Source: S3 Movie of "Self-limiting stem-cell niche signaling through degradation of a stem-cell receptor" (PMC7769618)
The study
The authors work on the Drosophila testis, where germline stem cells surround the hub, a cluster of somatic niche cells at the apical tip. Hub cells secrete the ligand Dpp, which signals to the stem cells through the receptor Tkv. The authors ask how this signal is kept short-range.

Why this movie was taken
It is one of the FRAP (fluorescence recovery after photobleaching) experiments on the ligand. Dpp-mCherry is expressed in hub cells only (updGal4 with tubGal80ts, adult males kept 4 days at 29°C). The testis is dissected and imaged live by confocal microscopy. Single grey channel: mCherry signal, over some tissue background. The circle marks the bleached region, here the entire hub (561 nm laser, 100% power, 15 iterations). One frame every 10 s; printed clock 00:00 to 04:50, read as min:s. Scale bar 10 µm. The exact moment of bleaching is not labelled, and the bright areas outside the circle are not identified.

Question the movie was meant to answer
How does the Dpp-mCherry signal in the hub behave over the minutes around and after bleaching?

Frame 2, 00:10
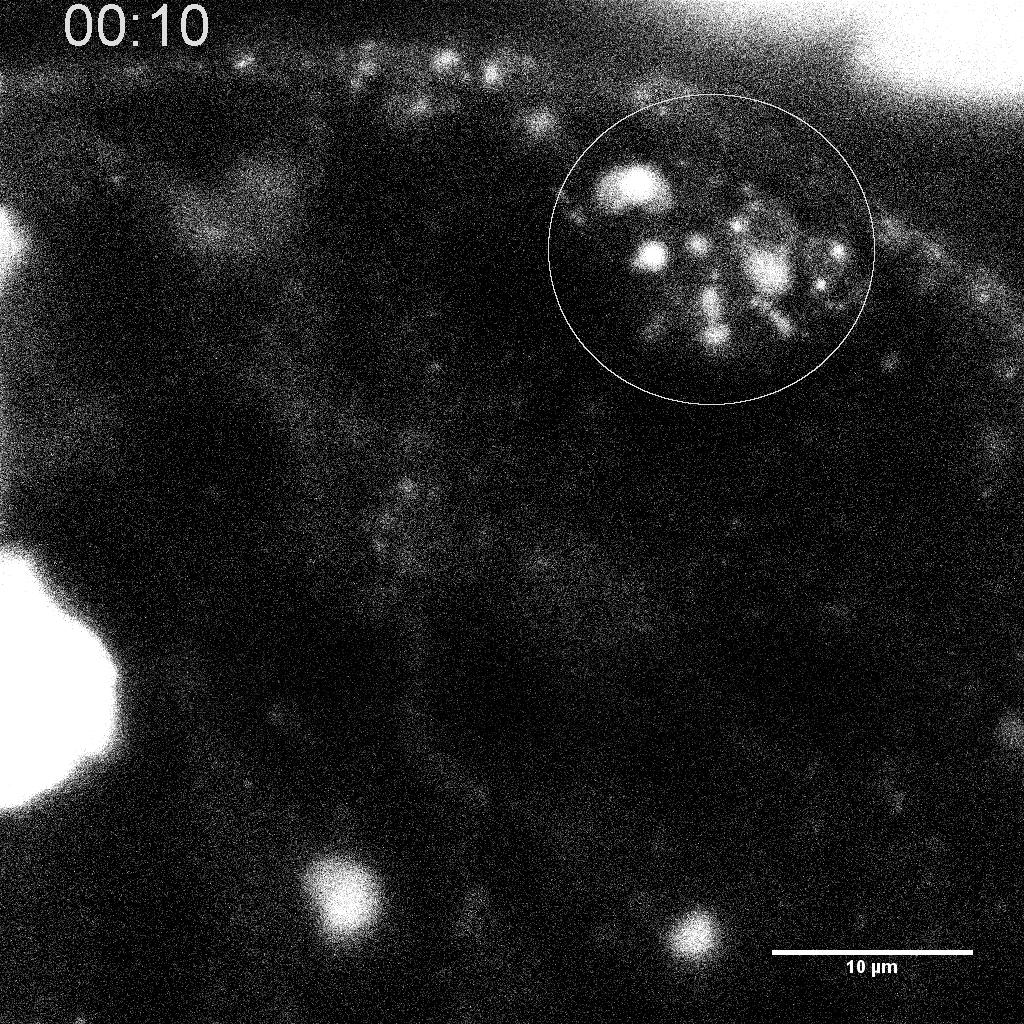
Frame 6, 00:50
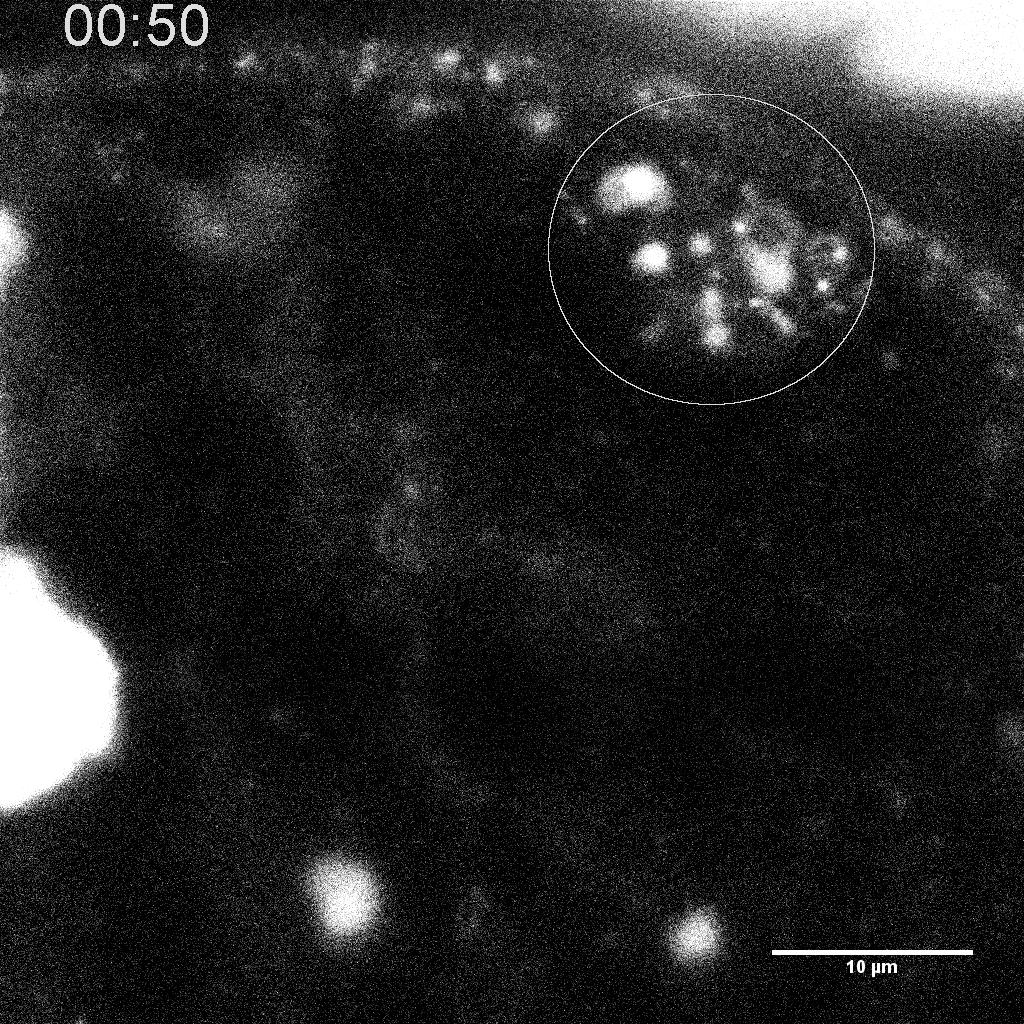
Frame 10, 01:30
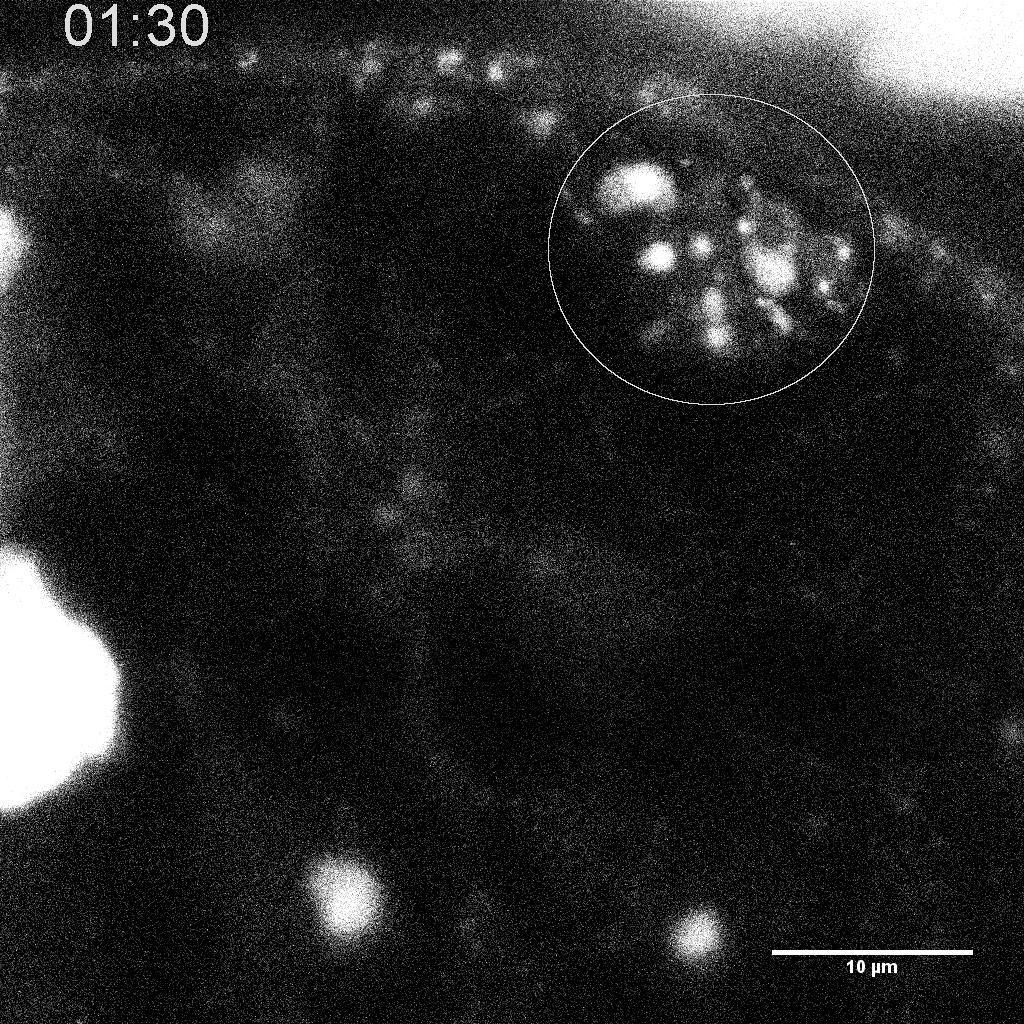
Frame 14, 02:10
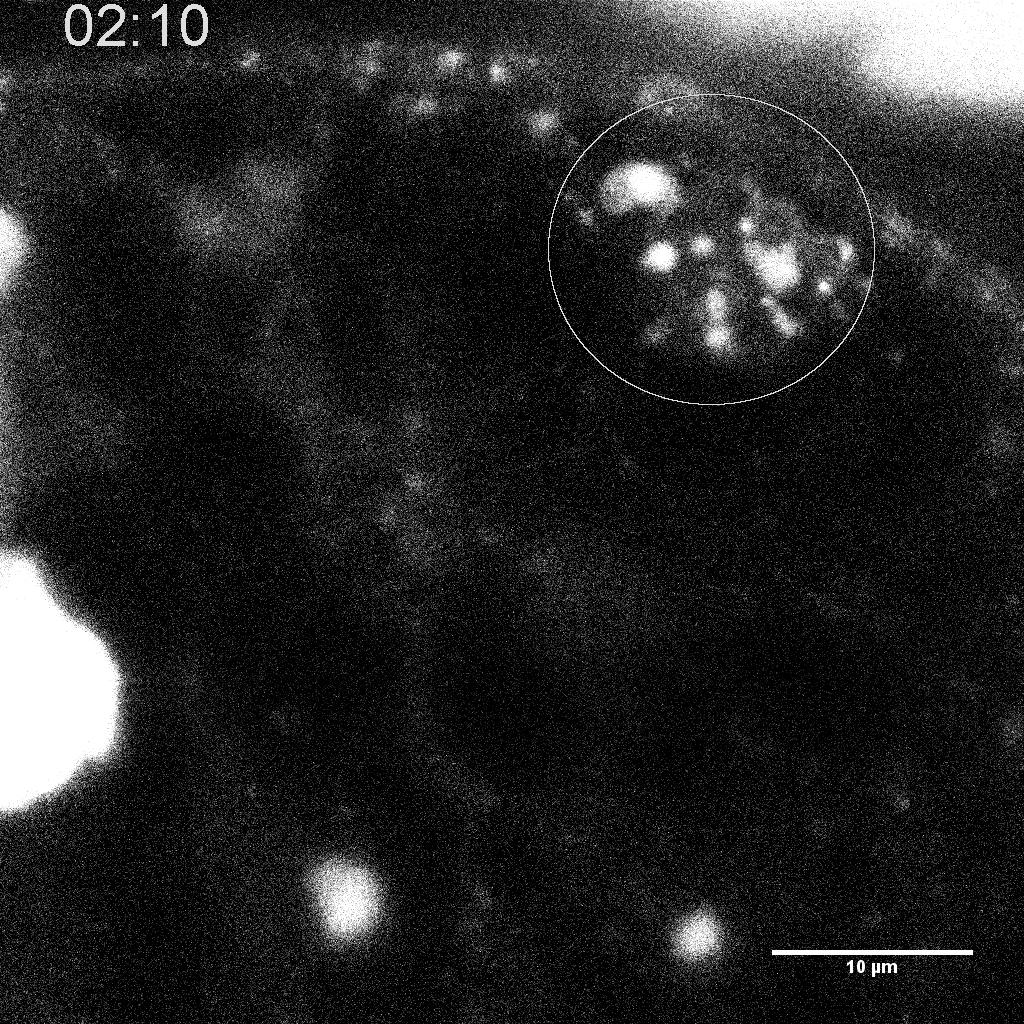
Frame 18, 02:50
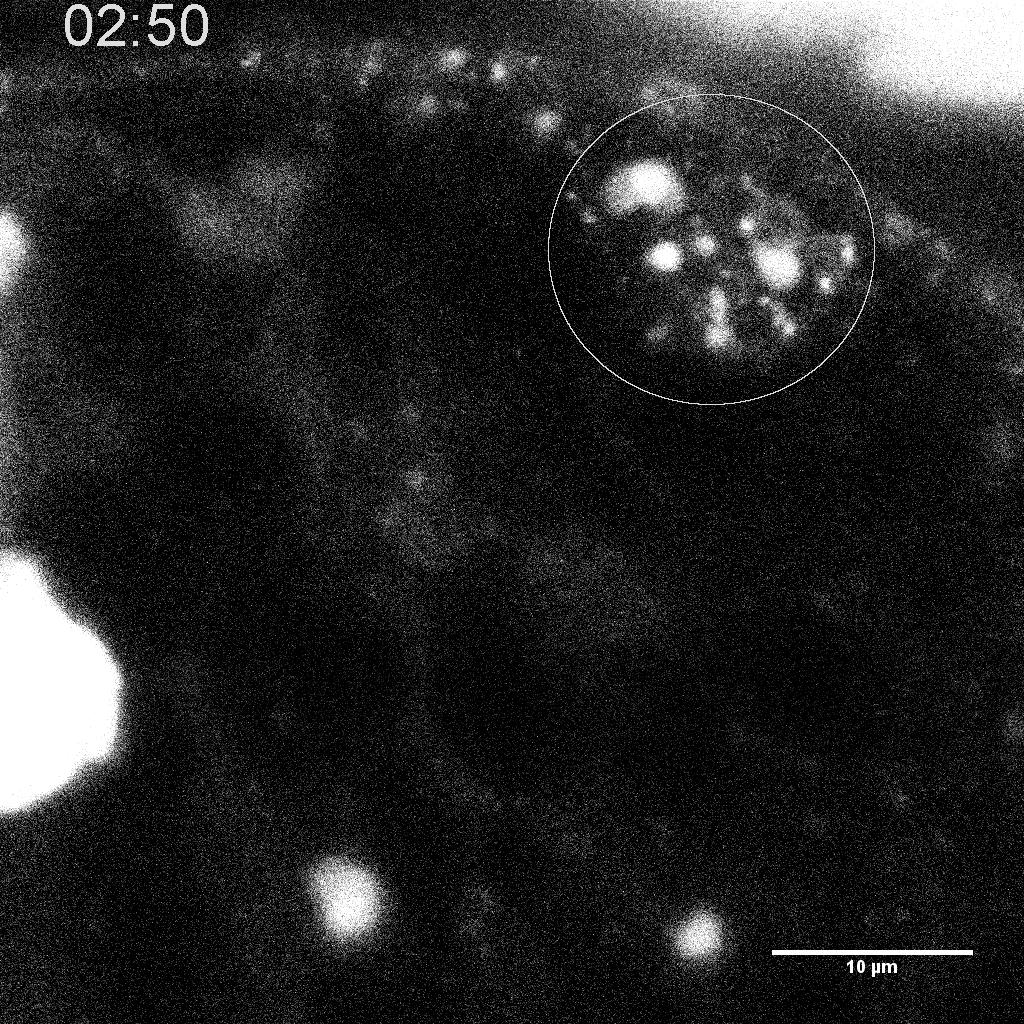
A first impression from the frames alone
Three elongated ligand bodies fan out toward the germ cells, and one breaks into beads. Seen: after the bleach removes the glare, the elongated structures lie on the side facing the germ cells. Their long axes roughly converge on the hub centre, while bodies elsewhere in the hub are round or ring-shaped. The upright body stays two-lobed throughout. The rod is thin and continuous early and becomes a compact body plus a separate spot from 03:50. Established: germline stem cells extend microtubule-based nanotubes into the hub, where Dpp meets Tkv. Inference: the rods could be ligand lined up on or around nanotubes, with the beads being clusters along a tube or a collapsing tube. The notes treated the rod only as a tubule or vesicle row and did not consider the shared orientation. With only three structures in one plane, the alignment could be chance, and hub-cell boundaries or elongated endosomes could also give it.

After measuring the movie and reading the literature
One ligand-filled rod parts; the fan is chance-level
In one fly testis movie, one of three elongated bodies carrying the Dpp signal parts in two within about 30 seconds, but the way the three point to a common spot is no tighter than chance allows, and they look more like compartments inside niche cells than ligand on stem-cell nanotubes.

The tests that would decide what these bodies are, markers for germ-cell nanotubes, membranes and lysosomes in depth and across many hubs, cannot be run on these files. One test that could be run went against the finding: the shared orientation is at chance level.

Once the hub is bleached, three elongated Dpp-mCherry bodies stand out along its lower edge: a faint streak, an upright two-lobed body and a thin rod. They are already outlined before the bleach. Early on, their axes cross within 0.1 µm, some 2 µm from the hub centroid. For three bodies fixed in advance this would be rare (0.06%). But six elongated bodies were available, and some trio of six crosses this tightly near the centroid in 14% of random draws. From frame 5 the crossing also loosens. In the other Dpp-mCherry movie, 8 to 11 elongated bodies per window average 48-55 degrees from the radius, no better than random.

One of the three, the rod, does part. It shortens from 3.1 to 2.7 µm and at 03:50 is a 1.6 µm body plus a 0.6 µm spot, not a string of beads. The link darkens from 150 to 52 grey levels in 30 s while both ends stay bright. Against a simple snap, a neighbouring spot about 2 µm away moves in the same frames, and the hub is shearing. Fission is somewhat more likely than a local move out of the plane.

The nanotube reading is not supported. The upright body is 0.8-1.4 µm wide and looks like two touching vesicles; the rod swells from 0.36 to 0.66 µm. None of the three can be followed to a germ cell. What remains in its favour is the rod's thin inner end and length. The simplest account, inferred and not shown, is Dpp in endolysosomal or secretory compartments of hub cells.

The source paper agrees in outline: most hub Dpp is inferred to be inside cells and some sits in acidic compartments. Fig 4G prints this movie, but its last panel precedes the break. Its no-Dpp control (S5 Fig) bleaches a distal area and shows some bright puncta without Dpp-mCherry. The receptor, not Dpp, is reported as threads on nanotubes, mainly after lysosome inhibition. Fission of tubular lysosomes is known in fly muscle, and ovarian projections touch Dpp puncta. What is left as new is one unlabelled rod parting once, in one hub.

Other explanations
(1) Dpp bound to Tkv along germline nanotubes. For: bodies lie on the edge presumed to face germ cells and point inward; the rod is 3 µm long with a 0.36 µm inner end; Tkv threads on nanotubes exist (Fig 3L). Against: upright width; 0 of 3 bodies can be followed to a germ cell (no germ-cell marker); Tkv-decorated nanotubes in about 2% and threads in about 20% of control hubs (Fig 3M, 3J, read from plots); fan at chance level; S2 not radial. About 10% for the rod, under 5% for all three.

(2) Dpp at hub-cell borders. For: rim and septum-like signal in S2; Tkv next to hub cortex in S1. Against: no membrane marker; bodies thick and lumpy. About 10%.

(3) Break as an optical-plane or local-movement effect. For: hub shear, a neighbouring spot moving at the same frames, new tail at frames 29-30. Against: only the gap darkens while both rod ends stay bright. About 40% for the break; compatible with the main explanation.

(4) Bleach made the bodies: outlines in frame 1 argue against. About 3%. Whether bleach damage provoked the later break is untested.

(5) Autofluorescent granules: the no-Dpp control in S5 Fig shows a cluster of bright puncta (position of the hub not marked, scaling unknown). Against: very bright in the driver line here, and strongly bleached. About 3%.

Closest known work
Nearest: PMC7769618 (source, opened in passages). Same movie in Fig 4G; Tkv threads on nanotubes; Dpp in hub lysosomes. Left as new: only that one Dpp rod parts in one hub.

PMC4574298 (opened in passages): Drosophila muscle tubular lysosomes extend, retract, fuse and undergo fission live. Same kind of event; differs in tissue and in having a lysosome marker.

PMC6688100 (opened in passages): ovarian stem-cell cytocensors make stable contacts with Dpp-mCherry puncta, live. Same idea as the proposed reading; differs in tissue, and puncta rather than rods.

PMC10850516 (opened in passages): endogenous mGL-Dpp, same tissue; intracellular hub pattern after fixation. Supports compartments; no rods.

PMC12415295 (search opening only): ovarian cytonemes in BMP reception.

Inaba 2015 (testis nanotubes) did not come up and was not read.

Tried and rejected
- The fan as a non-random arrangement: rejected. P=0.0006 for a fixed trio becomes 0.14 when any 3 of the 6 elongated bodies could have been chosen.
- A radial rule for elongated hub bodies: not found in S2. The same code gives a mean of 20 degrees for 6 bodies in early S3, so it can see one; in frames 27-30 it gives 38 degrees for 4 bodies.
- Noise, whole-field drift or bleaching as cause of the break: rejected. Local movement or tilt: not rejected, and the moving neighbour spot strengthens it.
- Bleach creating the bodies: rejected.
- The first segmentation took in the drawn circle and was redone. The hub centroid moved 19 px between the two, so radial angles carry several degrees of error.
- Rod total flux is not used for the break because strip background rises late.

